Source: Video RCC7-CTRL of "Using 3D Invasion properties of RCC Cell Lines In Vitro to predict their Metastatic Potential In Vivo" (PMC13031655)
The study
The authors compare human renal cell carcinoma lines in 2D culture, as 3D spheroids in a gel, and in chick, zebrafish and mouse models. In one experiment they treat spheroids (also called tumoroids) of two lines, 786-O and RCC7, with SB-431542, a TGFβ receptor inhibitor.

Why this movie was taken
It is the control without inhibitor for RCC7, a patient-derived line that is VHL(+); whether a vehicle was added is not stated. By the general protocol, cells were coated with magnetic nanoparticles, seeded at 3000 per well, grown for 3 days into a spheroid, then embedded in collagen I (3 mg/ml) with fibronectin (10 µg/ml). Single panel, greyscale transmitted light, no fluorescent marker visible. The methods give a CELLCYTE X imager, 4X, hourly; this file has 46 frames and its clock runs from 00:00 to 90:00 (read as hours:minutes), so about 2 h per frame. Scale bar 100 µm.

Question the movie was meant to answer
How do the spheroid and its cells behave in the gel over time without the inhibitor, as a baseline for the treated spheroids?

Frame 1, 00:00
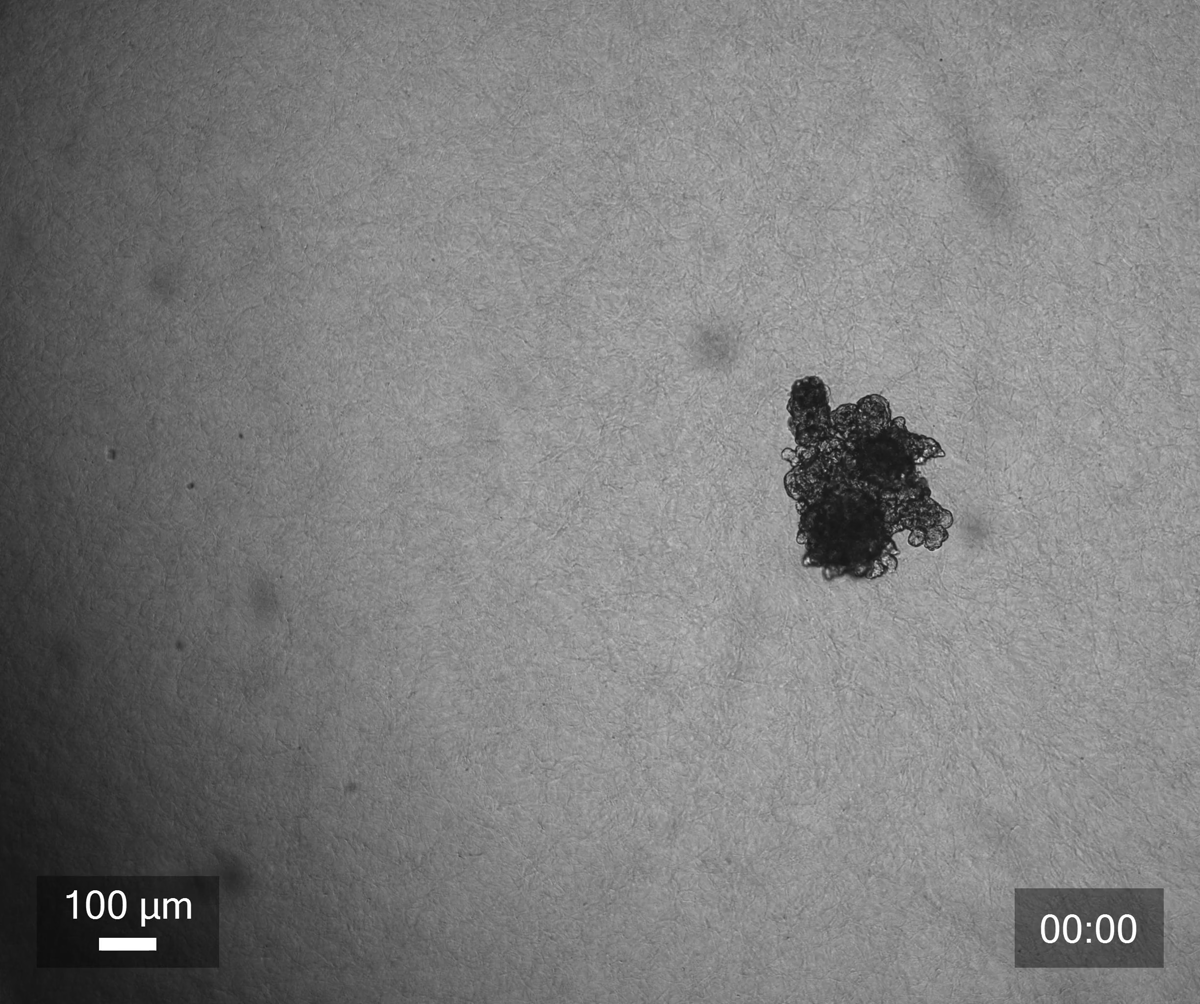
RCC7 carcinoma cells have been assembled into a tumoroid and enclosed in a fibrillar collagen I gel with fibronectin, a simplified version of a tumour nodule facing stroma. Two forces compete here: cell–cell adhesion and cortical tension hold the aggregate together, while integrins on the outer cells can grip the matrix, letting them pull on fibres and crawl out, singly or as cohesive strands. In many carcinomas TGFβ signalling shifts this balance toward invasion by loosening junctions and raising contractility and matrix remodelling. Here the receptors are not inhibited, so any autocrine or serum TGFβ can act, and this spheroid sets the baseline. RCC7 retains VHL, so HIF should not be constitutively stabilised by VHL loss.

At the start the cells are cohesive but poorly compacted: the aggregate, roughly 300 by 350 µm, is a cluster of lobes rather than a sphere, probably smaller clumps that have not fully fused. Two lobes are nearly opaque, from thickness, packing or retained nanoparticles; transmitted light cannot separate these, or show death. The thinner edges consist of rounded, smooth-bordered cells and buds, with no thin protrusions or escaped cells evident. The surrounding fibres form a fine mesh without obvious alignment toward the tumoroid, so invasion and traction have not visibly begun.

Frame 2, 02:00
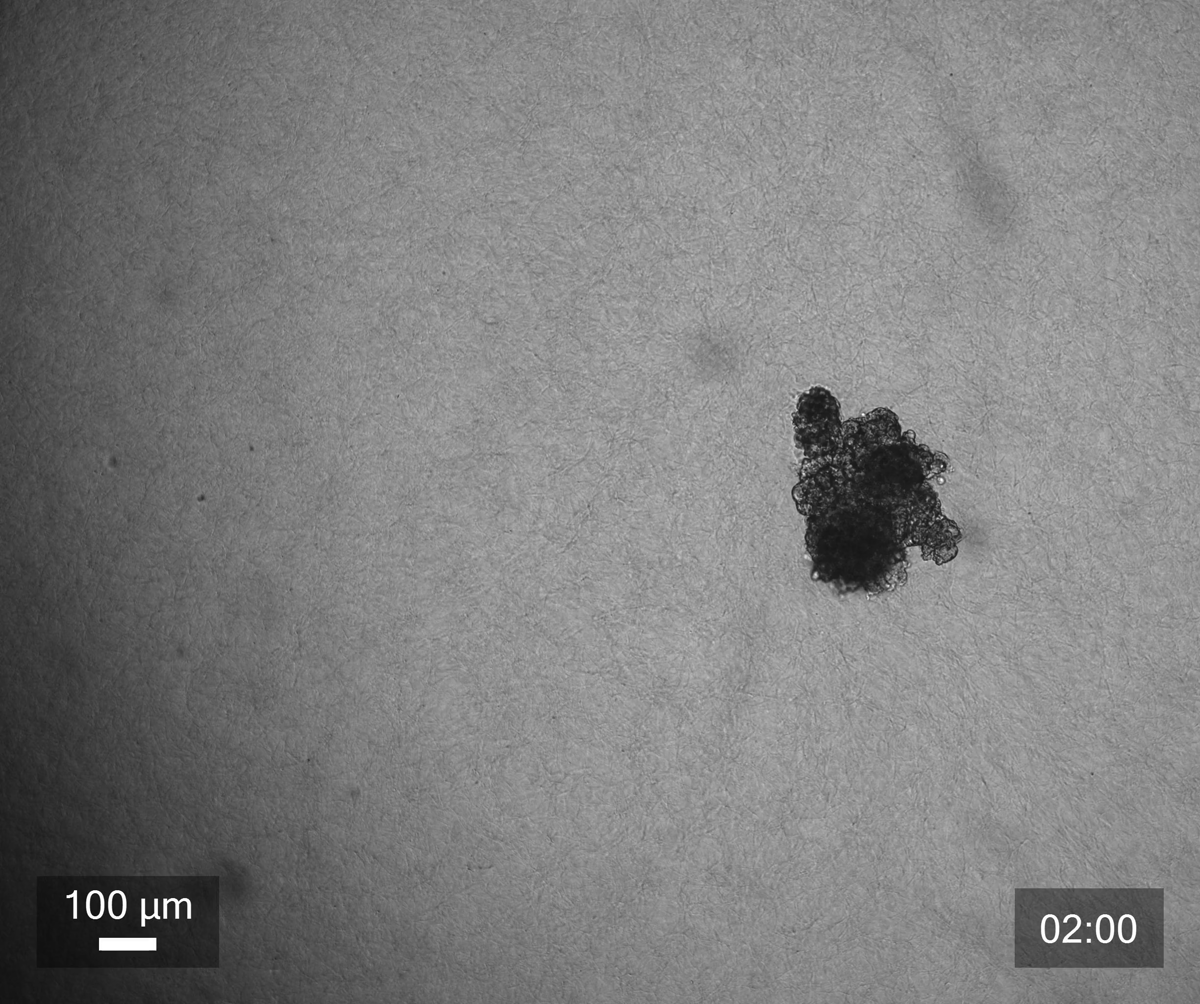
The tumoroid's cells are rearranging locally, and cohesion still dominates over invasion. On the side with the smaller lobes, the pointed bud has become shorter and rounder, and the cluster of separate rounded buds below it now has a more continuous outline. A small bud on the opposite flank is no longer distinct. This fits neighbouring cells extending their contacts, probably through cadherin adhesion and actomyosin tension, so that bulges are drawn into the mass. A change in focus, evident along the blurred base, could account for part of the smoothing and for the more granular surface.

The aggregate has not compacted overall: its length and width are nearly unchanged and the finger-like lobe persists. Its small displacement is shared by particles in the gel, so it is not migration. One or two small refractile bodies at the margin could be blebs, debris or loosened cells. No clear invasive strands or radial fibre alignment have appeared, so any early matrix engagement remains below what this view reveals.

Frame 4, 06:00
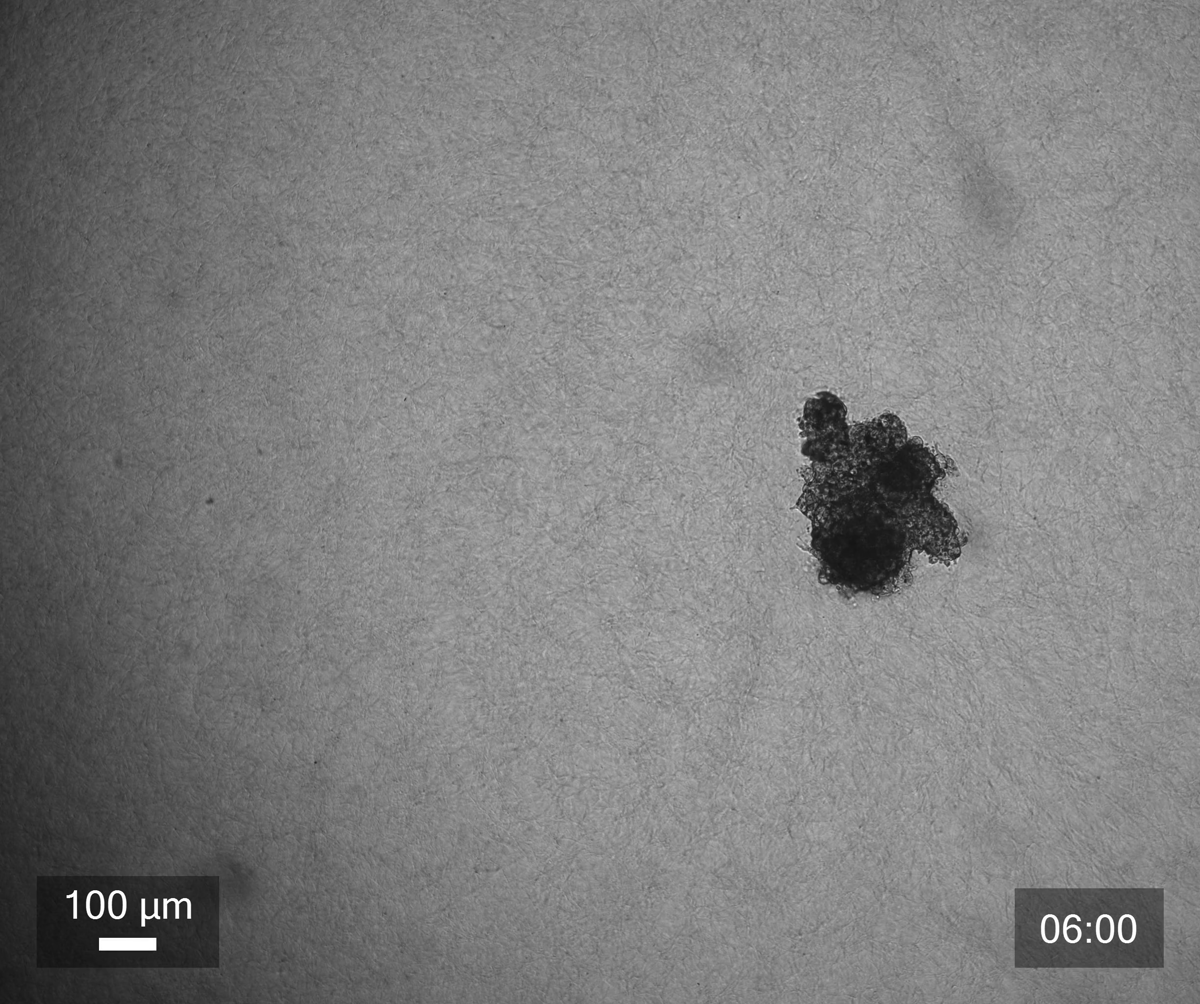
The tumoroid's surface is reorganising: its outer cells are losing the smooth, rounded contours that marked the buds, without yet leaving the mass. Little changed up to 04:00, when the flank bud below the finger-like lobe still bulged smoothly. By 06:00 that bud has flattened into a ragged, pointed edge, and the bud on the opposite flank has become a broader, granular wedge. The finger-like lobe now looks denser, with a dark clump at its base.

One reading is that smooth sheets of surface cells are giving way as cells change their contacts and begin to grip collagen and fibronectin through integrins, with short points as first protrusions. Blebbing or shedding of dying cells would also roughen the edge, and the small round bodies there fit that too. The shifted focus, sharper at the base, exaggerates the texture but hardly explains the altered outlines.

Overall size is nearly unchanged, and nearby fibres show no clear radial alignment, so neither strong compaction nor established invasion is evident.

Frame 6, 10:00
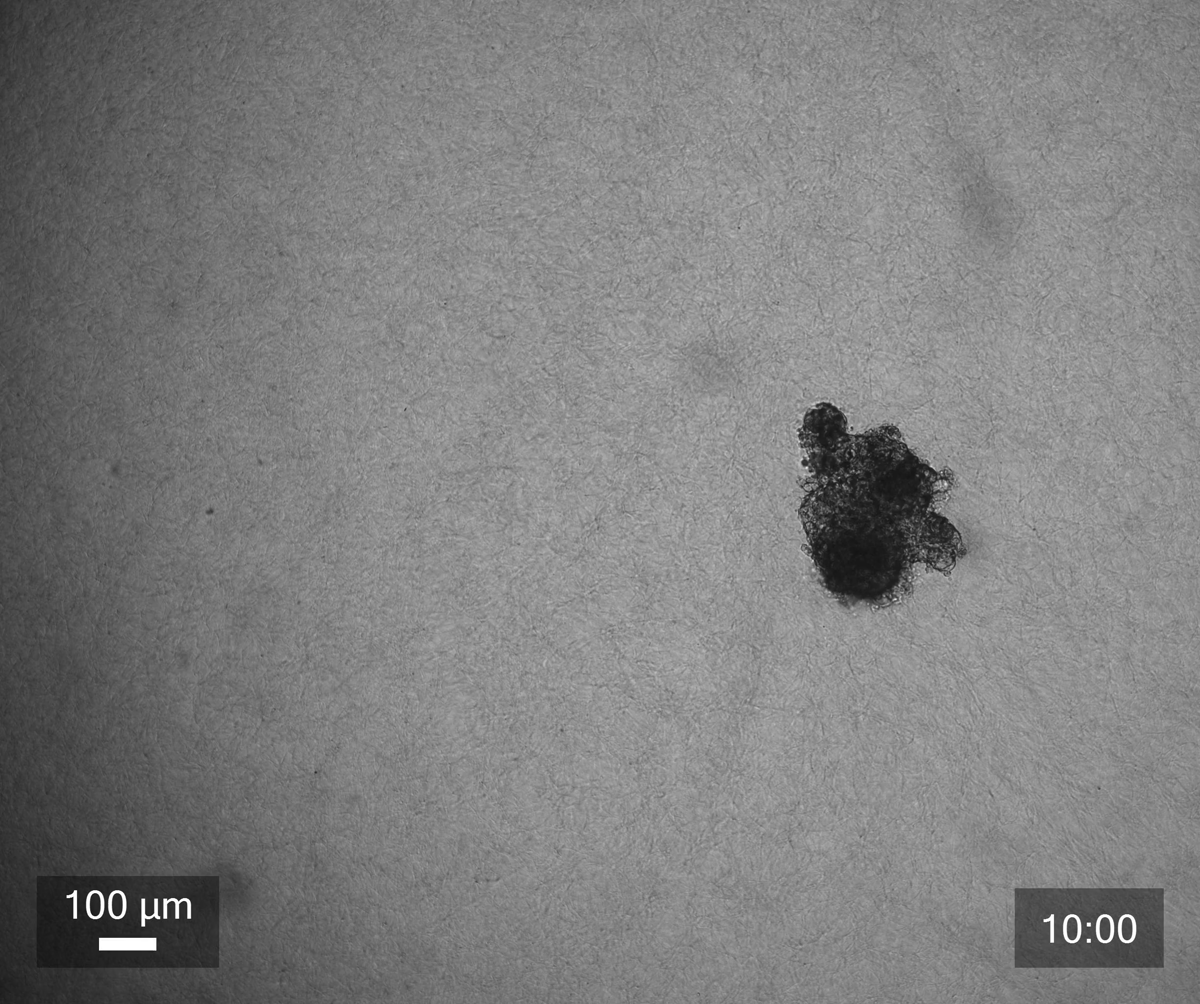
The tumoroid's surface stays mobile, and its cells test the matrix without yet invading it. The flank below the finger-like lobe, ragged at 06:00, rounds up by 08:00 and is a smooth, convex border at 10:00; reversible bulging of the outer layer, driven by cortical tension and shifting contacts, fits this. Beside the large opaque lobe at the base, however, a short spike present at 06:00 becomes a straight process some 40–50 µm long at 08:00, then is reduced to a small rounded bulge by 10:00. It is probably a protrusion that reached into the collagen and withdrew.

On the opposite flank, the granular wedge has become a rounded lobe of thin-walled, translucent bulges, and a small clear-centred ring sits at the edge of the neighbouring dark lobe. These could be stretched sheets of cells around fluid, as other kidney epithelia can form, or large blebs on stressed cells; transmitted light cannot decide. The finger-like lobe keeps a compact tip.

Overall size barely changes and no cell escapes. The nearby gel creeps inward by under 1 µm, at most a first hint of traction.

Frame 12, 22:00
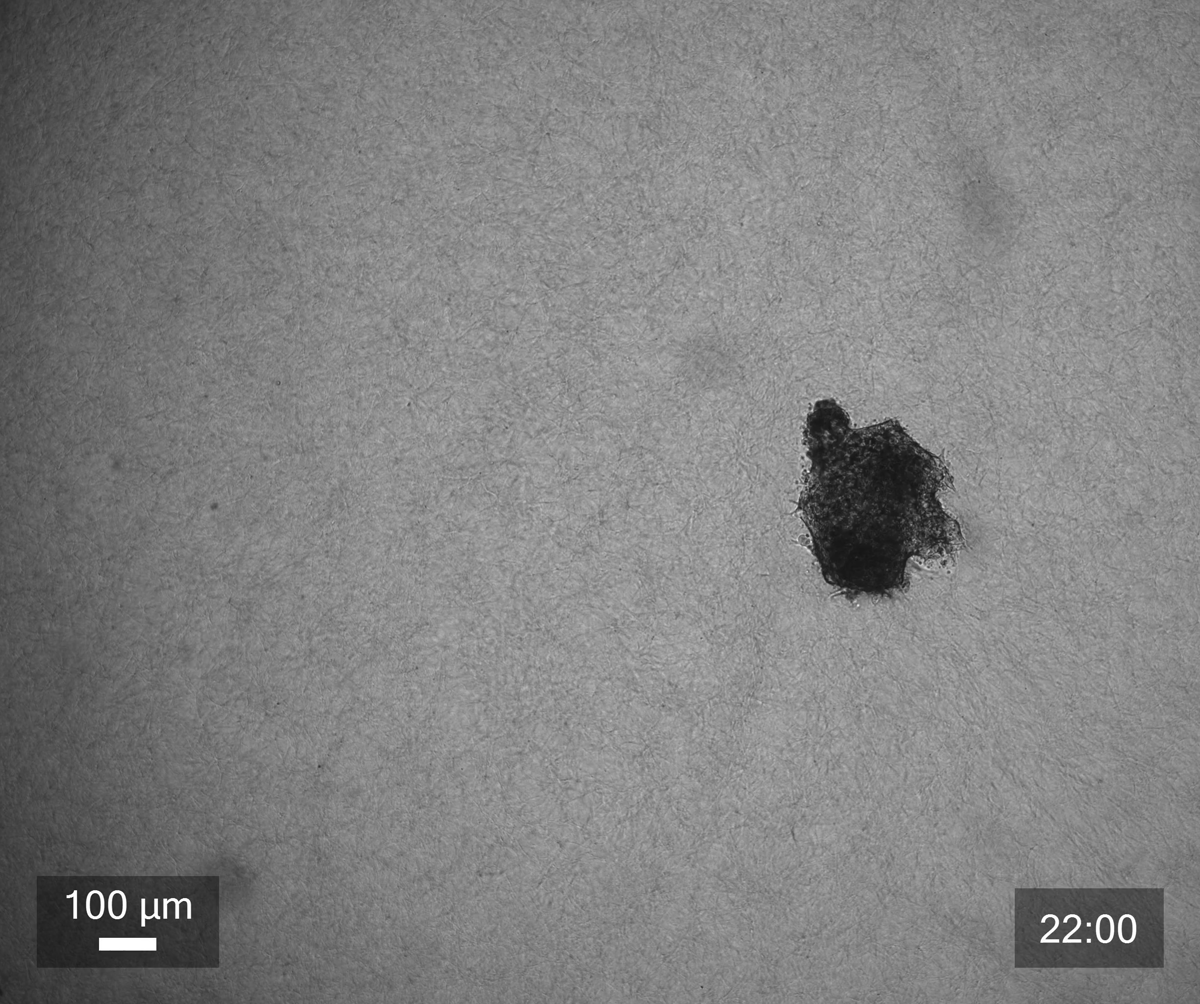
The tumoroid is consolidating, pulling on its matrix, and starting to send a cell into it. Between 12:00 and 16:00 the translucent bulges and clear-centred ring disappear. The notches between lobes then partly fill, the two opaque lobes become less distinct, and surface cells join into straighter, taut edges meeting at corners, as expected if actomyosin tension is transmitted along a cohesive layer anchored to collagen. Length and width hardly change, so this is mainly infilling; proliferation could contribute but cannot be seen.

The tension reaches the gel: since 10:00 the collagen within about 200 µm of the surface has crept roughly 3 µm toward the tumoroid, on every side and less with distance. In other tumour spheroids such inward matrix movement reflects collective contractility (PMC7192581).

Thin spikes recur from 12:00. A spindle-like cell body with a forked tip juts out below the finger-like lobe at 18:00, but rounds up against the margin by 20:00, and fine spikes lower down shorten by 22:00. By contrast, at 22:00 a pale process about 50 µm long appears in the notch beside the base. The small round bodies there could be shed or dying cells. Fibres show no definite radial alignment.

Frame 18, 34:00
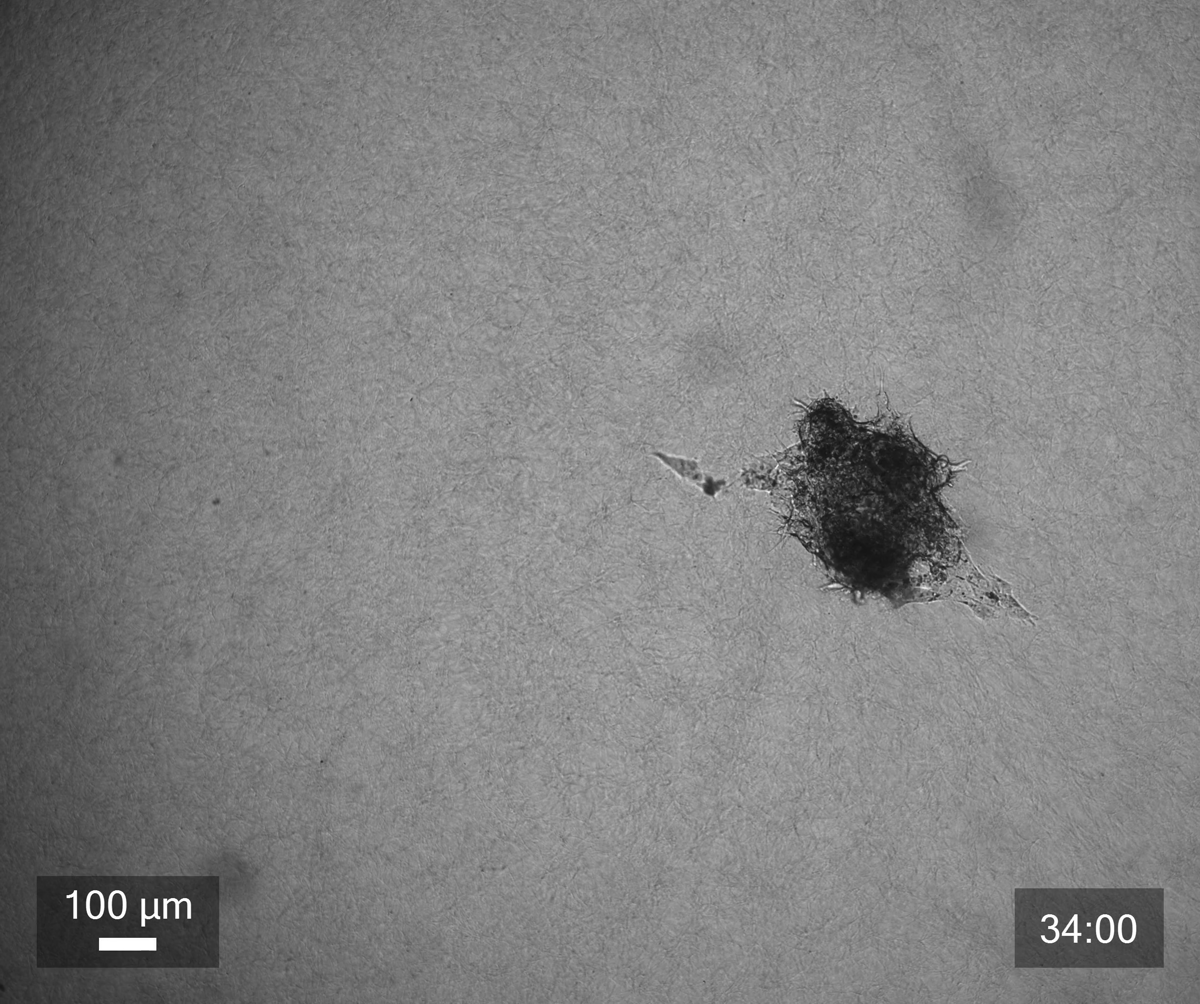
The tumoroid has switched from probing to invasion, both as a cohesive strand and as a separating unit. At the notch beside the base, a pale spindle-shaped cell pushes out by 24:00. By 32:00 several cells have filled in behind the tip, forming a tapering sheet still joined to the mass, so leading-cell traction and retained junctions probably act together.

On the flank below the finger-like lobe, a dark clump at the edge by 24:00 becomes part of a thin strand by 28:00. The strand thins and breaks by 32:00, leaving an elongated cell, or a small group, that advances at roughly 20–30 µm/h. The clump now trails it, perhaps as carried nanoparticles or a rounded cell, while more cells emerge behind.

Most of the margin now bristles with spikes, suggesting widespread matrix gripping. The body neither shrinks nor clearly compacts. Oblique fibres near the attached strand were already present at 22:00, so contact guidance is possible, but new traction-induced alignment is not shown.

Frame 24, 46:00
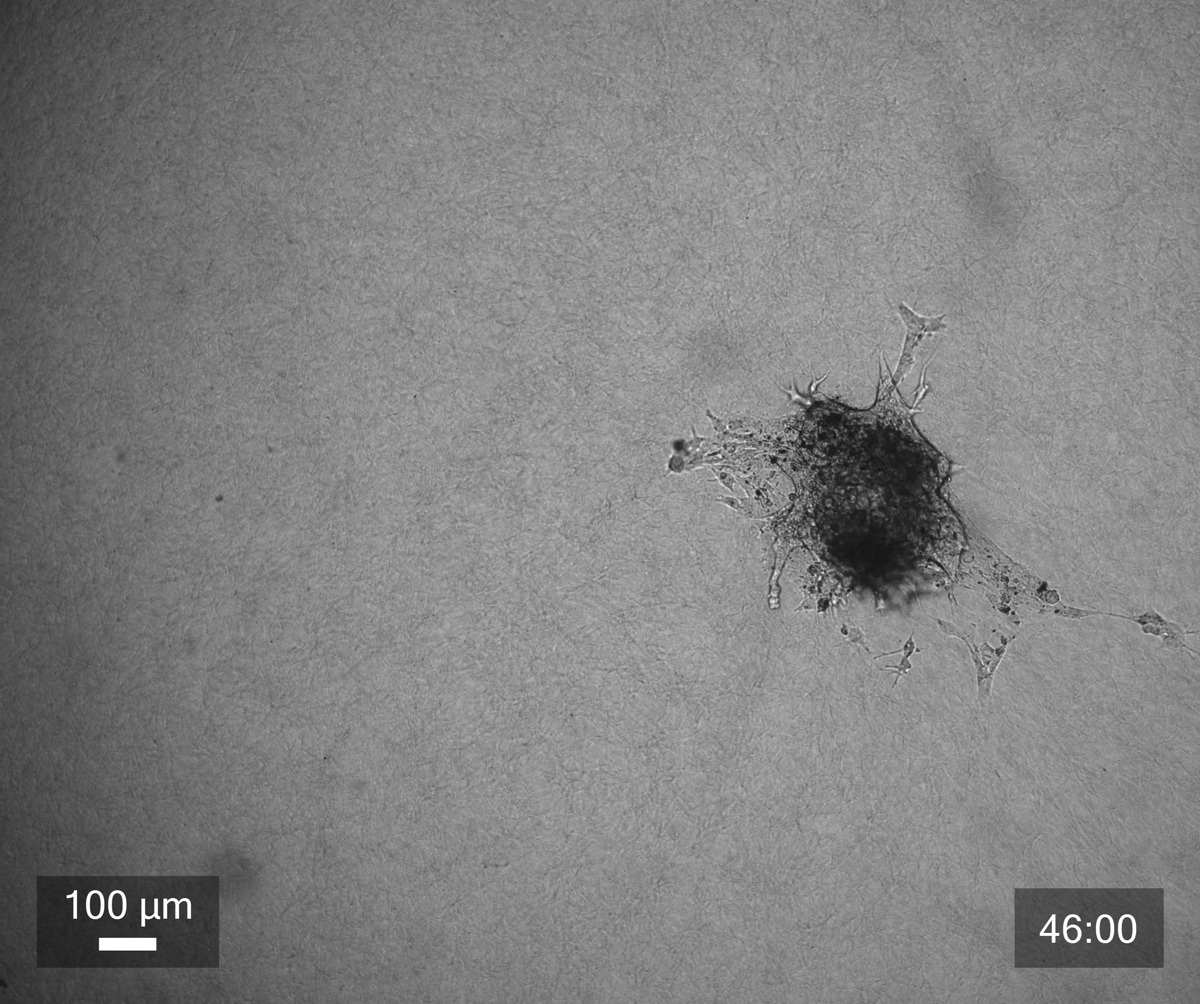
The tumoroid now invades on nearly all sides, and most cells advance as connected groups rather than singly. The elongated unit that had broken away beside the finger-like lobe extended until 36:00, then pulled back its leading process by about 100 µm by 40:00, while cells behind caught up and formed a broad, netted front. My earlier reading of lasting separation was premature: cells here detach and rejoin.

At the base, the cohesive sheet advanced slowly until 38:00; a leader then accelerated to roughly 30 µm/h, drawing out a thin tether. A spindle cell also emerged between the finger-like lobe and its neighbour after 40:00 and now ends in a branched tip, typical of mesenchymal, integrin-based migration. Below the base, one cell had escaped by 40:00, drew in its processes at 42:00 and was a smooth sphere at 44:00; two adjoining, re-spreading cells stand there at 46:00, so it most probably divided.

Dark granules within the strands may be retained nanoparticles. The core stays similar in size, but its lobes merge and taut, concave edges span anchored points, consistent with actomyosin tension.

